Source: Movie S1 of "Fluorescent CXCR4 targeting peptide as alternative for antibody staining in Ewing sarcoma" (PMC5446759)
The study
The authors test a fluorescent peptide that targets the chemokine receptor CXCR4, MSAP-Ac-TZ14011, on cultured Ewing sarcoma cell lines, using flow cytometry and live confocal imaging, and compare it with antibody staining and CXCR4 RNA levels.

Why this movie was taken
It is a control used to estimate how long to incubate cells with the peptide. The cells are MDA-MB-231 X4, a human breast cancer line that stably overexpresses GFP-tagged human CXCR4. Green is CXCR4-GFP; red is the peptide, which carries a Cy5.5 dye and was added to the culture at 0.27 µM; yellow to orange is where the two colours coincide. Single panel, live confocal imaging with a 63x oil objective, one image every 2 min. The caption says 3 h after peptide addition, but the printed clock runs from 13:50:45 to 15:30:45 (100 min) in the usable frames; whether the first frame is the exact moment of addition is unsure. No scale bar is given.

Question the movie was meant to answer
Where are the peptide and receptor signals in these living cells, and how, if at all, do their positions and their relation to each other change over time?

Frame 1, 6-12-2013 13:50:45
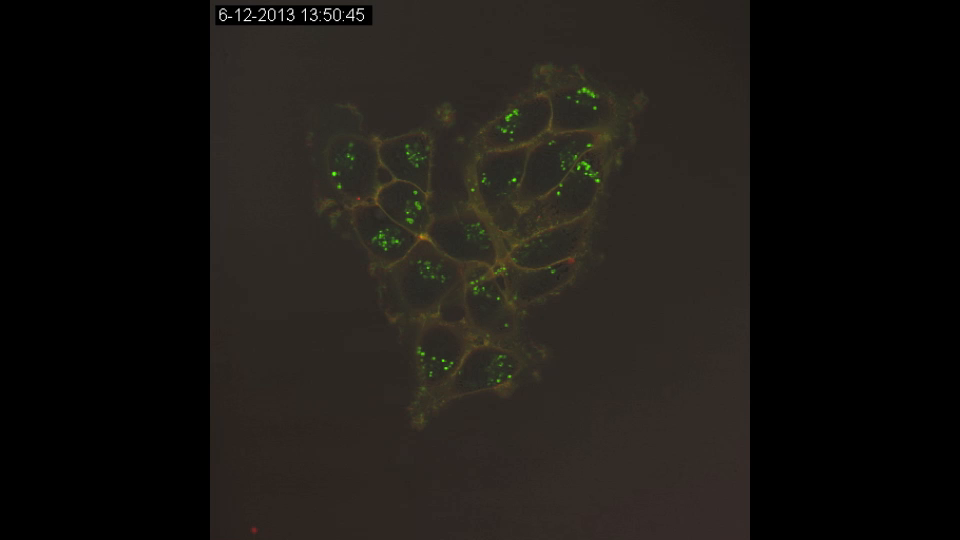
These breast cancer cells grow as a tight island and overexpress CXCR4, the receptor for the chemokine CXCL12, with a GFP tag. CXCR4 is a seven-pass membrane protein. Known work shows that it reaches the surface by secretion, is taken up through clathrin-coated pits, especially after CXCL12 binds, and is then recycled or sent to lysosomes. Overexpressing cells often hold a large internal pool as well. The peptide derives from T140-type antagonists, which occupy the ligand pocket without the usual strong activation. It should not readily cross membranes, so it can label surface receptor directly but should reach inner compartments mainly by endocytosis. The movie therefore tests whether bound peptide stays at the surface or travels inward.

Already, peptide and CXCR4-GFP coincide along cell–cell borders and on the ruffled free edges, so binding is under way or this frame follows addition by some time. Inside, nearly every cell carries a cluster of bright vesicles with GFP but no evident peptide. These are probably endosomal, lysosomal or Golgi-associated stores of receptor that the peptide has not reached. The few peptide-only specks are probably aggregates or debris. Borders between two cells look stronger partly because two membranes lie together there.

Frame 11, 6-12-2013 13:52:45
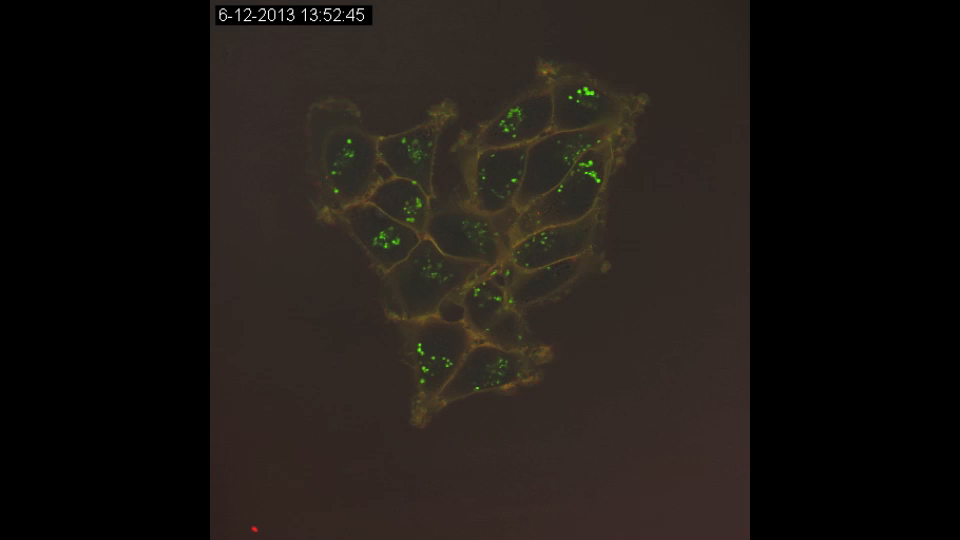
The receptor on the cell surface is still taking up peptide. Over these two minutes the ruffled free edges gain almost half again as much peptide signal, while their CXCR4-GFP rises by only about a fifth; the cell–cell borders also gain peptide. The cell-free medium becomes slightly more peptide-rich at the same time, so peptide is probably still spreading through the dish. This favours the first frame being early in labelling. In this cell line the peptide binds with a dissociation constant of about 187 nM (PMC5216351), so 0.27 µM should fill somewhat more than half of the receptors at equilibrium. A small focus shift sharpened some edges and may account for part of the gain.

Internal CXCR4 remains without evident peptide. The GFP vesicles have rearranged within their clusters, consistent with motor-driven movement along microtubules, although two-minute gaps prevent tracking single vesicles in these crowded groups. Receptor-bound peptide has therefore not visibly reached these stores.

The outer cells have reshaped their ruffles, probably through actin turnover, and these folds carry both receptor and peptide. The peptide-rich spot where several cells meet has faded, so it may have been a surface aggregate that moved or left the focal plane.

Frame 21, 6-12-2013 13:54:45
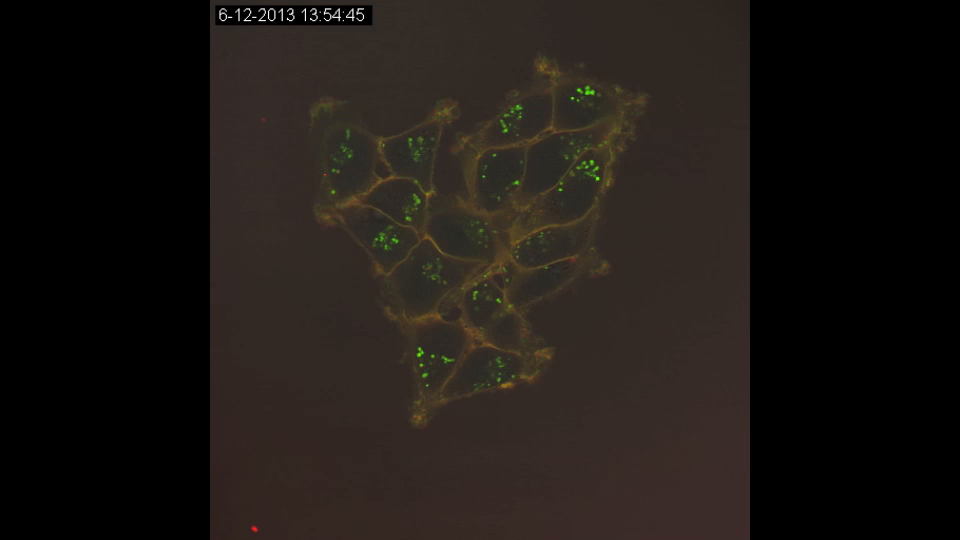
CXCR4 at the surface shows no clear further gain of peptide. The balance of peptide to CXCR4-GFP at the free edges is unchanged from two minutes ago, the shift at cell–cell borders is too small to trust, and the medium has barely changed. Most of the early rise in surface labelling therefore came in the preceding interval, although a slow continuation cannot be excluded.

The internal receptor pool remains peptide-poor. Its GFP vesicles have regrouped within most cells without acquiring evident peptide, so these stores are moving but have not visibly received labelled surface receptor. Early endosomes carrying peptide could still be too small or dim to resolve.

The clearest change is at the island's edge. One outer cell has replaced its broad, thin, curved lamella with a compact, receptor-bearing tuft, probably by actin-driven folding or retraction. Stacked membrane would brighten such a tuft without any new receptor delivery. The round gap between cells lower in the island has narrowed, probably as a neighbouring cell's membrane spread into it.

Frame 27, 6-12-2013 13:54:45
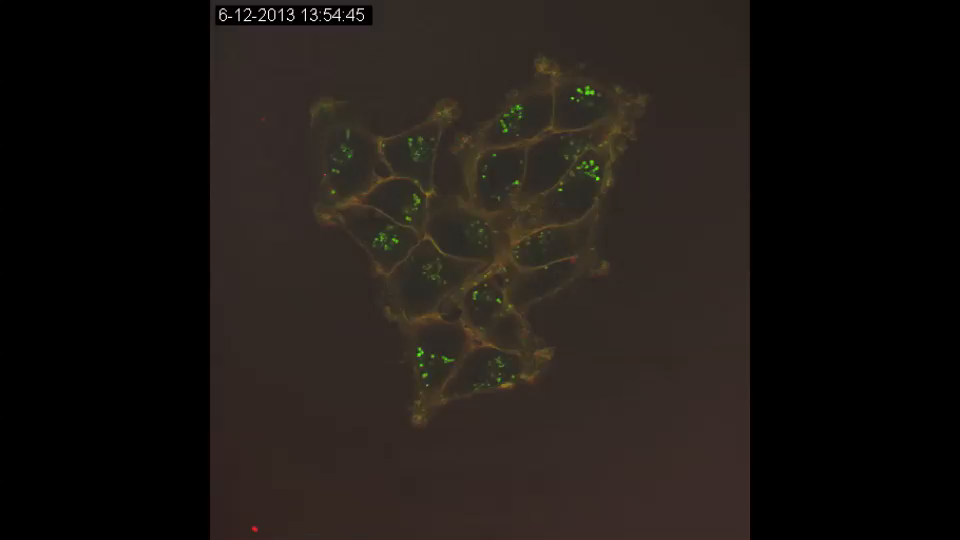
No biological time has passed. The clock still reads 13:54:45, and every GFP-bearing vesicle cluster, cell–cell border and ruffle is in the same place, so this is the same image of the cells shown again. The slightly duller, blurrier borders, ruffles and fainter vesicles come from video compression and do not show loss of CXCR4 or release of peptide.

The comparison sets a limit on what can be read from small changes: with no change in the cells, peptide signal at the borders differs by about a tenth and its balance with CXCR4-GFP by a few per cent. The larger rise in peptide at the free edges between 13:50:45 and 13:52:45 stands above this, whereas any shift between 13:52:45 and 13:54:45 does not. The coincidence of peptide and receptor at the surface, and the lack of evident peptide in the internal receptor stores, do not depend on such small differences and still stand.

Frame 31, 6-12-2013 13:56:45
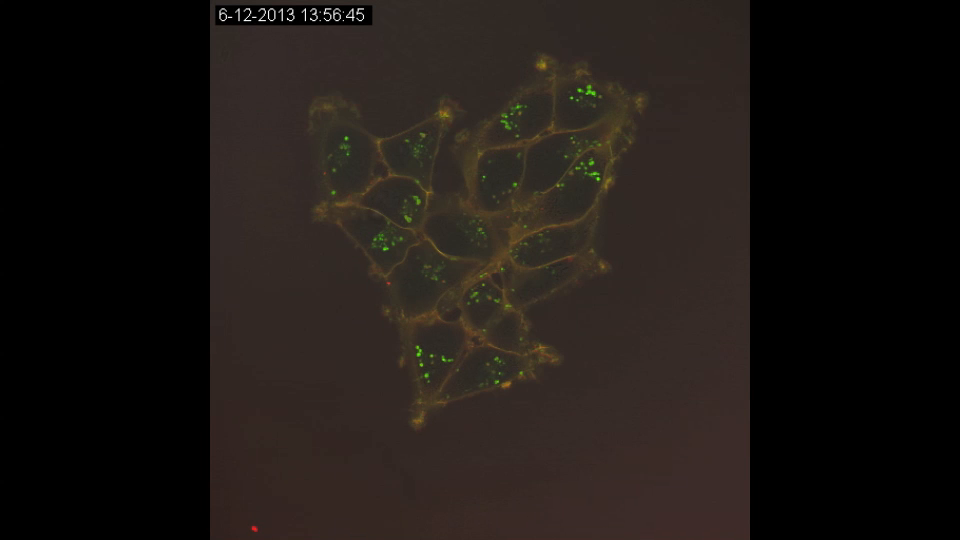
The outer cells continue to remodel their free edges while the receptor's overall distribution holds. One corner cell, whose edge was a compact tuft, now has a broader, arched lamella carrying both CXCR4-GFP and peptide. Folding and spreading over minutes point to cycling actin protrusion rather than lasting retraction. Two other tufts have gained brighter cores where both signals rise together, as expected if labelled membrane folds up; new binding would raise peptide alone.

Inside, the GFP vesicles have regrouped again, and most remain without evident peptide. A few spots in the upper cells' clusters look yellow to orange, possibly the first endosomes carrying peptide, but they are too few and faint to distinguish from colour noise or vesicles passing one another. Endocytosis of labelled receptor is therefore possible but not shown.

Small spaces are clearer at some meeting points between cells, through slight membrane shifts or a focus change. The new peptide-only speck at the island's edge is probably an aggregate.

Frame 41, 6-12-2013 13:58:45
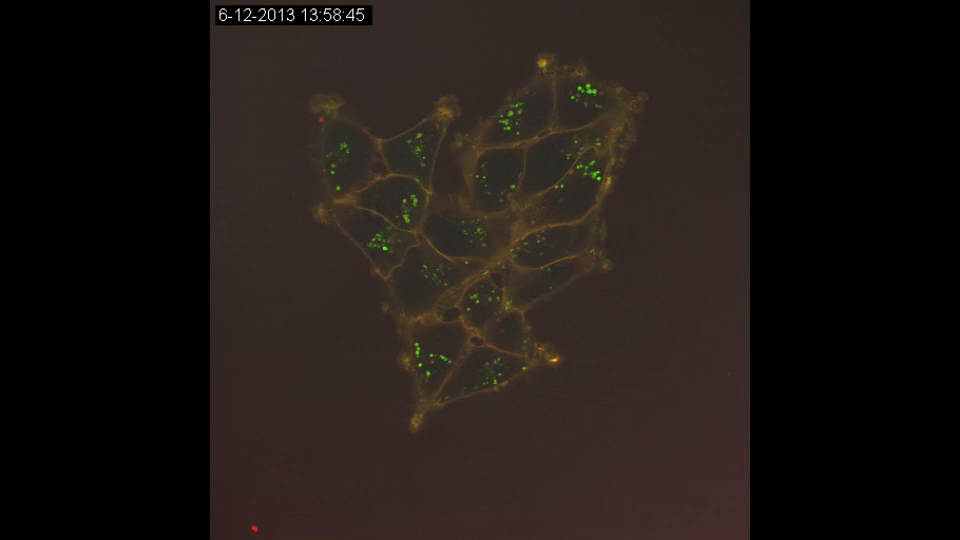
Some labelled receptor may now be entering the cells. Spots where peptide and CXCR4-GFP coincide are a little more numerous within the vesicle clusters, notably in the small round cell low in the island, the central cell and the upper-left cells. Constitutive endocytosis could carry bound peptide there without the receptor being activated. Fixed peptide aggregates or chance overlap could look the same, and no spot can be traced from the surface, so uptake is better supported but still unproven. Most vesicles, including the brightest, still lack evident peptide, as expected if they are older or newly made receptor stores.

The corner cell's arched lamella has folded back into a compact tuft, supporting repeated cycles of protrusion and folding. Another outer cell has gathered its ruffle into a dense fold where both signals rise together, again suggesting stacked membrane. Where several lower cells meet, a ragged opening has become one rounded gap, through membrane rearrangement or a slight focus shift. The peptide-only speck at the island's edge has gone, consistent with a loose aggregate.

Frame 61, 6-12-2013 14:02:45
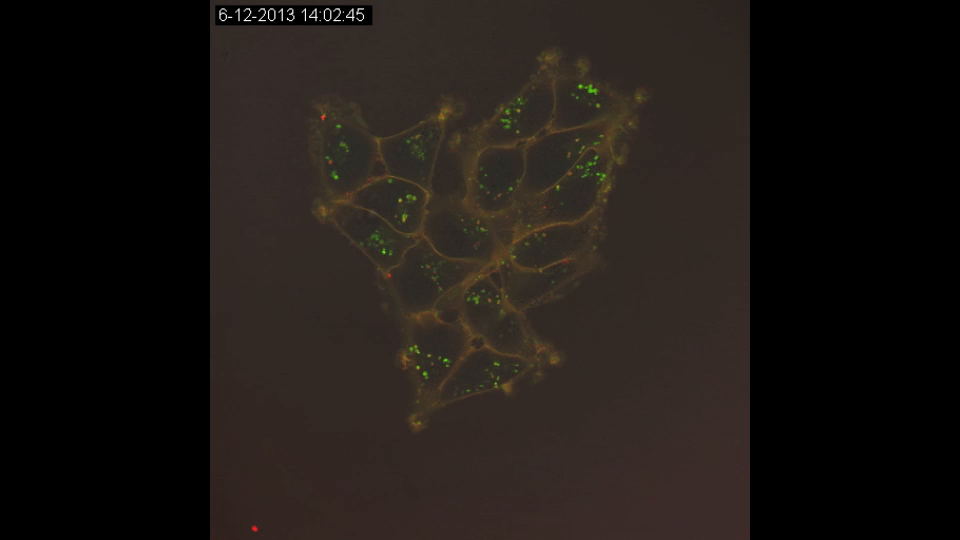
Labelled receptor is probably being carried inward, though the gain is local. Across the island, the share of vesicles that carry peptide has not risen since 13:58:45, but mixed vesicles have become clearer in the upper-right cells beside their curved shared border and in the upper-left corner cell, and they appear there at both new time points. The medium and cell–cell borders have not become more peptide-rich, so a general rise in peptide signal is an unlikely cause. Endocytosis of peptide-occupied receptor fits best, although no vesicle can be followed from the membrane. The brightest GFP clusters still lack evident peptide, suggesting that incoming receptor has yet to mix with most of the older stores.

In one left-central cell, some GFP vesicles resolve as rings, placing receptor on the limiting membrane of enlarged, probably late, endosomes.

At the island's edge, several bright ruffle cores have dispersed and the corner tuft has spread again, consistent with unfolding membrane rather than receptor loss. Peptide-dominated specks on two outer cells are probably attached aggregates.

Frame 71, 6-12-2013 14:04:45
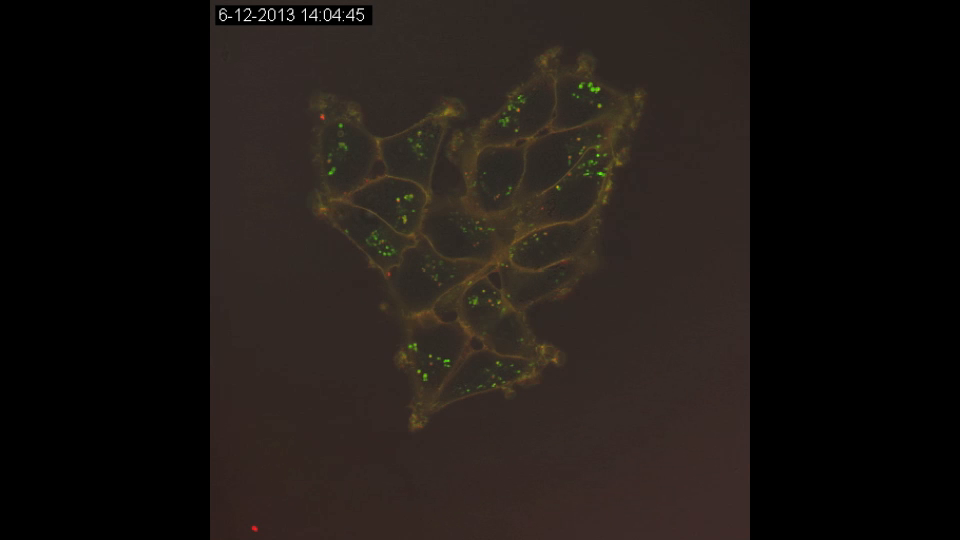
Receptor that has taken up peptide appears to remain inside the cells, which supports endocytosis over chance overlap. Mixed peptide/CXCR4-GFP vesicles persist in the upper-right cells beside their curved border, and in the small round cell low in the island they now look more distinct. Their number has not clearly risen, so uptake looks gradual. In one left-central cell, a spot rich in both signals still sits against larger GFP vesicles. This could be an incoming endosome docking with an older one, but fusion is not resolved. The brightest GFP clusters still lack evident peptide.

A hollow ring now shows in the upper-left corner cell, just inside its ruffling free edge. Its rim carries peptide as well as CXCR4-GFP, in about the proportion seen at the cell surface, so it is probably newly internalised surface membrane, such as a macropinosome closed from a ruffle, rather than one of the older GFP stores. Its formation was not seen.

Ruffles keep remodelling: the corner cell's upper edge has gathered into a second tuft, while a compact tuft on the lowest cells' free edge has loosened. Peptide-rich specks on two outer cells have stayed put, as expected for attached aggregates.

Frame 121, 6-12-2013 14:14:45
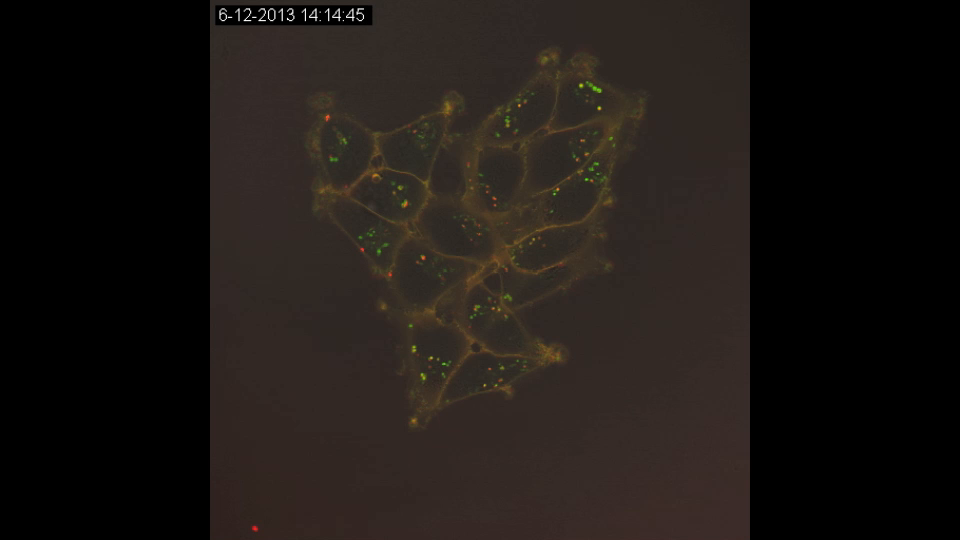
Receptor that bound peptide at the surface is now collecting inside the cells, and endocytosis is much better supported. Over these ten minutes, vesicles with both signals, or with mostly peptide, became clearly more numerous in the central cells, the cell beside the large gap and the lowest cells. The rise is sustained, while the medium has not become richer in peptide. Existing GFP stores are also being loaded in place: in the left-central cell the large bodies have turned from GFP-dominated to mixed, and in the upper-right corner cell a lone vesicle that can be followed from image to image gained peptide by nearly half while its GFP held steady. Incoming endosomes probably fuse with these older stores. Peptide-dominated spots elsewhere could mean acid quenching of GFP or receptor breakdown, since Cy5.5 is less pH-sensitive; vesicle movement between the two colour scans could also separate the signals.

A new ring carrying both signals sits just inside the left-central cell's upper border, probably a macropinosome or infolded membrane, and the earlier ring in the upper-left corner cell persists. Most members of the upper-right corner cell's GFP chain are still peptide-poor, but its end member now holds clear peptide, so mixing is incomplete rather than absent. Ruffles along the right-hand free edge have thinned, through retraction or a focus change.

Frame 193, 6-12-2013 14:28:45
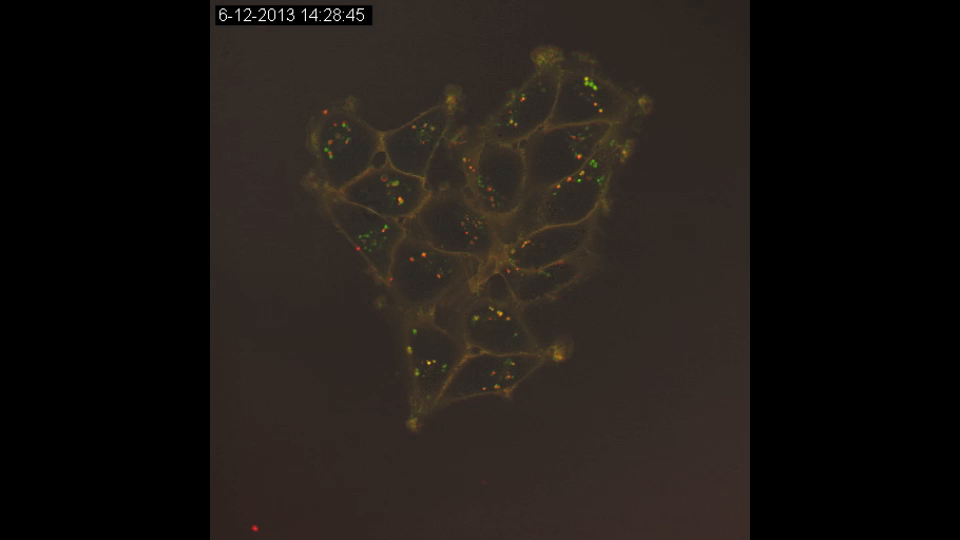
The cells keep moving peptide-occupied CXCR4 inward, and the internal store is now mixed in nearly all of them. The upper-left corner cell, which held one or two peptide-bearing vesicles at 14:14:45, gained several more over the interval and kept them, while its neighbour to the right gained a few. The cell on the left free edge still holds mostly GFP vesicles, with one peptide-rich vesicle beside them, so the pace differs between cells. In the upper-right corner cell, the bright GFP chain has bunched up; GFP still dominates it, but its peptide has roughly doubled since the start while its GFP has held, so even this old store receives incoming peptide slowly. The timescale fits basal receptor traffic: in another cell line, CXCR4 without ligand is internalised with a half-time of about 22 min (PMC8115334).

The ring in the left-central cell flattened against the upper border, then reappeared as a complete ring just inside it, favouring a macropinosome over a simple infold. The ring in the upper-left corner cell has become smaller. The rims of both now look more peptide-dominated, perhaps through GFP quenching or receptor sorting out.

Borders still carry both signals, so uptake has not emptied the surface; recycling or new receptor probably replaces some of it. Their slight dimming is within focus variation.

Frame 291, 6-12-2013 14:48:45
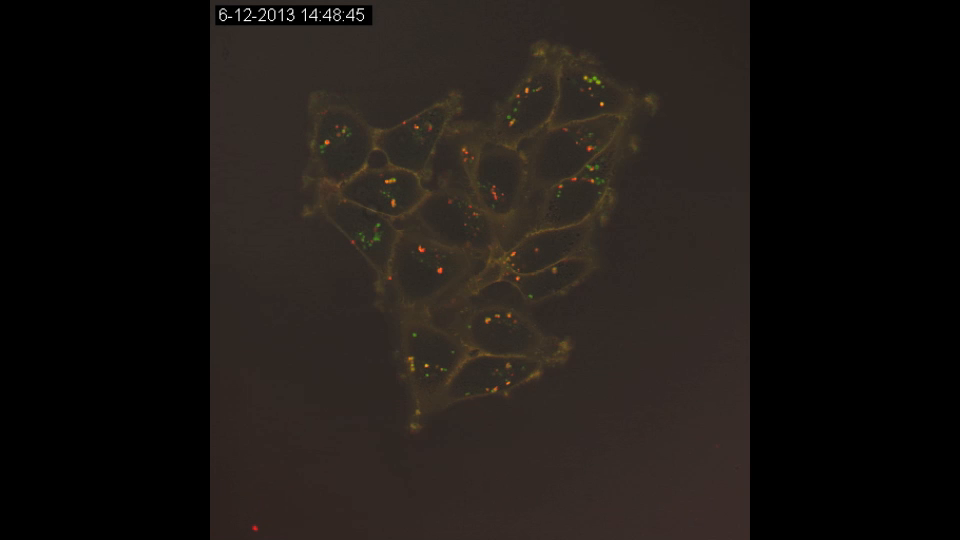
The cells now hold a fairly steady amount of peptide in their vesicles: the total rose little over these twenty minutes, as if uptake is approaching balance with recycling, release or breakdown, though individual vesicles still brighten. In the upper-right corner cell, a lone vesicle gained peptide by more than half with its GFP unchanged, so it became peptide-dominated through loading rather than GFP loss. Peptide-bearing compartments also gather. In the cell beside the large gap, two neighbouring peptide-rich spots drew together over several minutes into one irregular clump, and a second pair had earlier joined into a large body opposite. This suggests clustering or fusion of late endosomes or lysosomes, though tight docking would look the same. In the rounded central cell, the already peptide-rich vesicle group became more strongly peptide-dominated.

The ring in the left-central cell shrank steadily, its rim growing more peptide-dominated, until it was a compact peptide-rich body by about 14:38:45 and then faded or left focus. The ring in the upper-left corner cell also shrank to a compact spot. This resembles maturing macropinosomes, which in immune cells break up into tubules and smaller vesicles (PMC9630563).

The left free-edge cell still holds bunched GFP stores, with only an occasional peptide-rich vesicle among them. The upper-right GFP chain keeps its GFP and now carries nearly as much peptide. Borders and ruffles carry both signals but are slightly dimmer; small net surface loss, focus change, bleaching and membrane unfolding are not excluded.

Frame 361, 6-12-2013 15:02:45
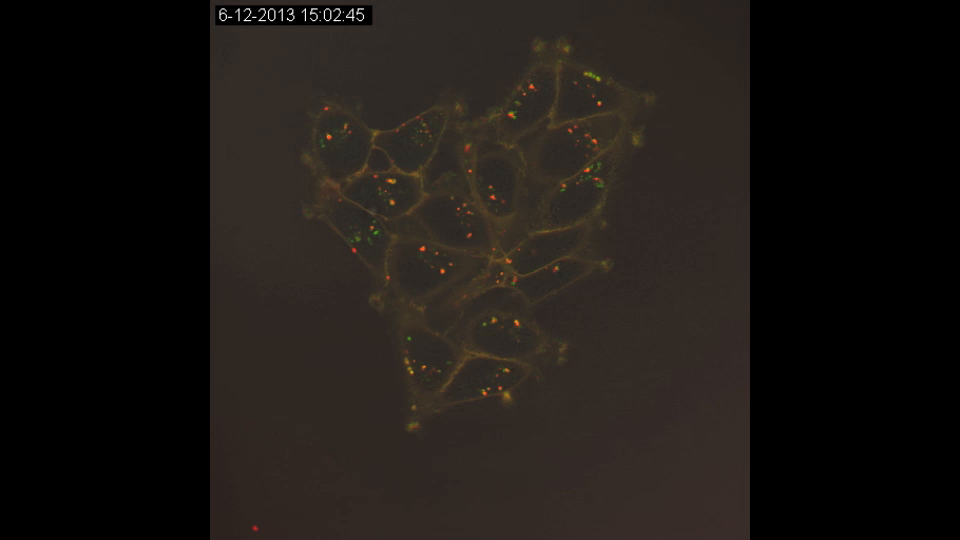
The cells hold their vesicular peptide at a roughly steady total while delivery still differs between cells. The clearest gain is in the right-hand cell below the two uppermost ones: its mostly faint peptide spots have become a sustained row of bright, peptide-dominated vesicles. GFP in vesicles has fallen further across the island, so more of the remaining vesicles are peptide-dominated without a matching rise in peptide. In the left free-edge cell, a mixed vesicle still sits among GFP stores that are otherwise peptide-poor. The upper-right chain also persists, close to the cell's edge, with GFP and peptide now nearly balanced, so this long-lived store does mix with incoming cargo.

The large bodies are not permanent: beside the large gap, one became elongated and was later replaced by separate spots, while the rounded central cell's cluster loosened. Late endosomes or lysosomes are probably docking and separating reversibly, although fission or focus change could look similar.

Borders retain both signals, so surface receptor is not exhausted. Free edges keep remodelling: one lower-right tuft shrank while a neighbouring cell formed a new tip. Between the upper-left cells, the round gap became angular as their borders shifted.

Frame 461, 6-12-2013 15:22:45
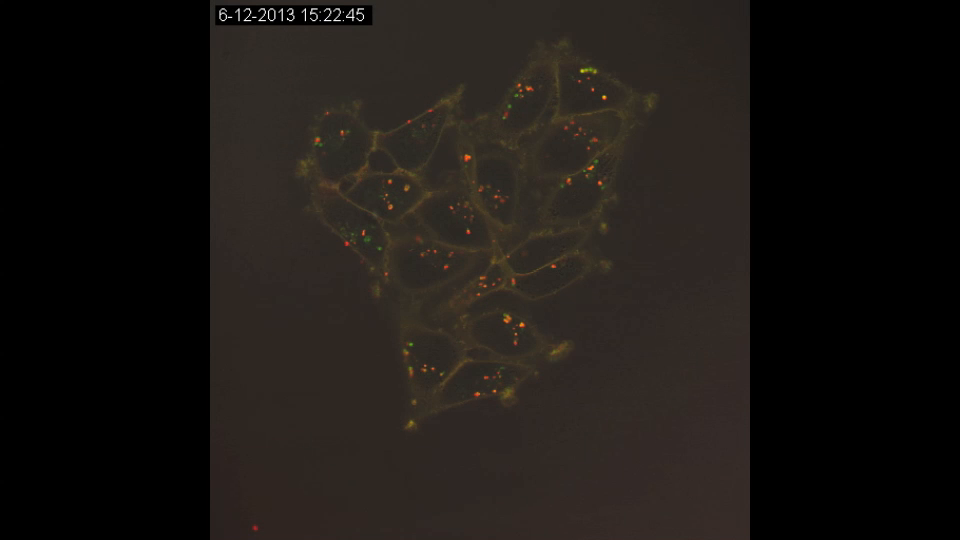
The island as a whole neither gains nor loses vesicular peptide over these twenty minutes, and its vesicular GFP has also stopped falling, so receptor traffic looks close to a steady state with exchange continuing in single cells. In the left free-edge cell, a bright peptide-rich vesicle has settled among the GFP vesicles and persisted. The narrow cell below the island's central junction has gained a row of peptide-rich vesicles that built up over many minutes, though a small focus change could have added some. The upper-right chain holds comparable GFP and peptide and is no longer a separate store.

Late endosomes or lysosomes appear to be regrouping in both directions. In the slender cell left of the oval central cell, separate peptide-rich spots became a close pair and then one compact body, through docking or fusion. Beside the large gap, large bodies gave way to several smaller ones, so there is no one-way coarsening.

Borders keep both signals and have not dimmed further, so any surface receptor taken in during this interval is being replaced. Cell contacts are also rearranging: a second small gap has opened beside the left-central cell, and its upper neighbour now holds a drawn-out tip.

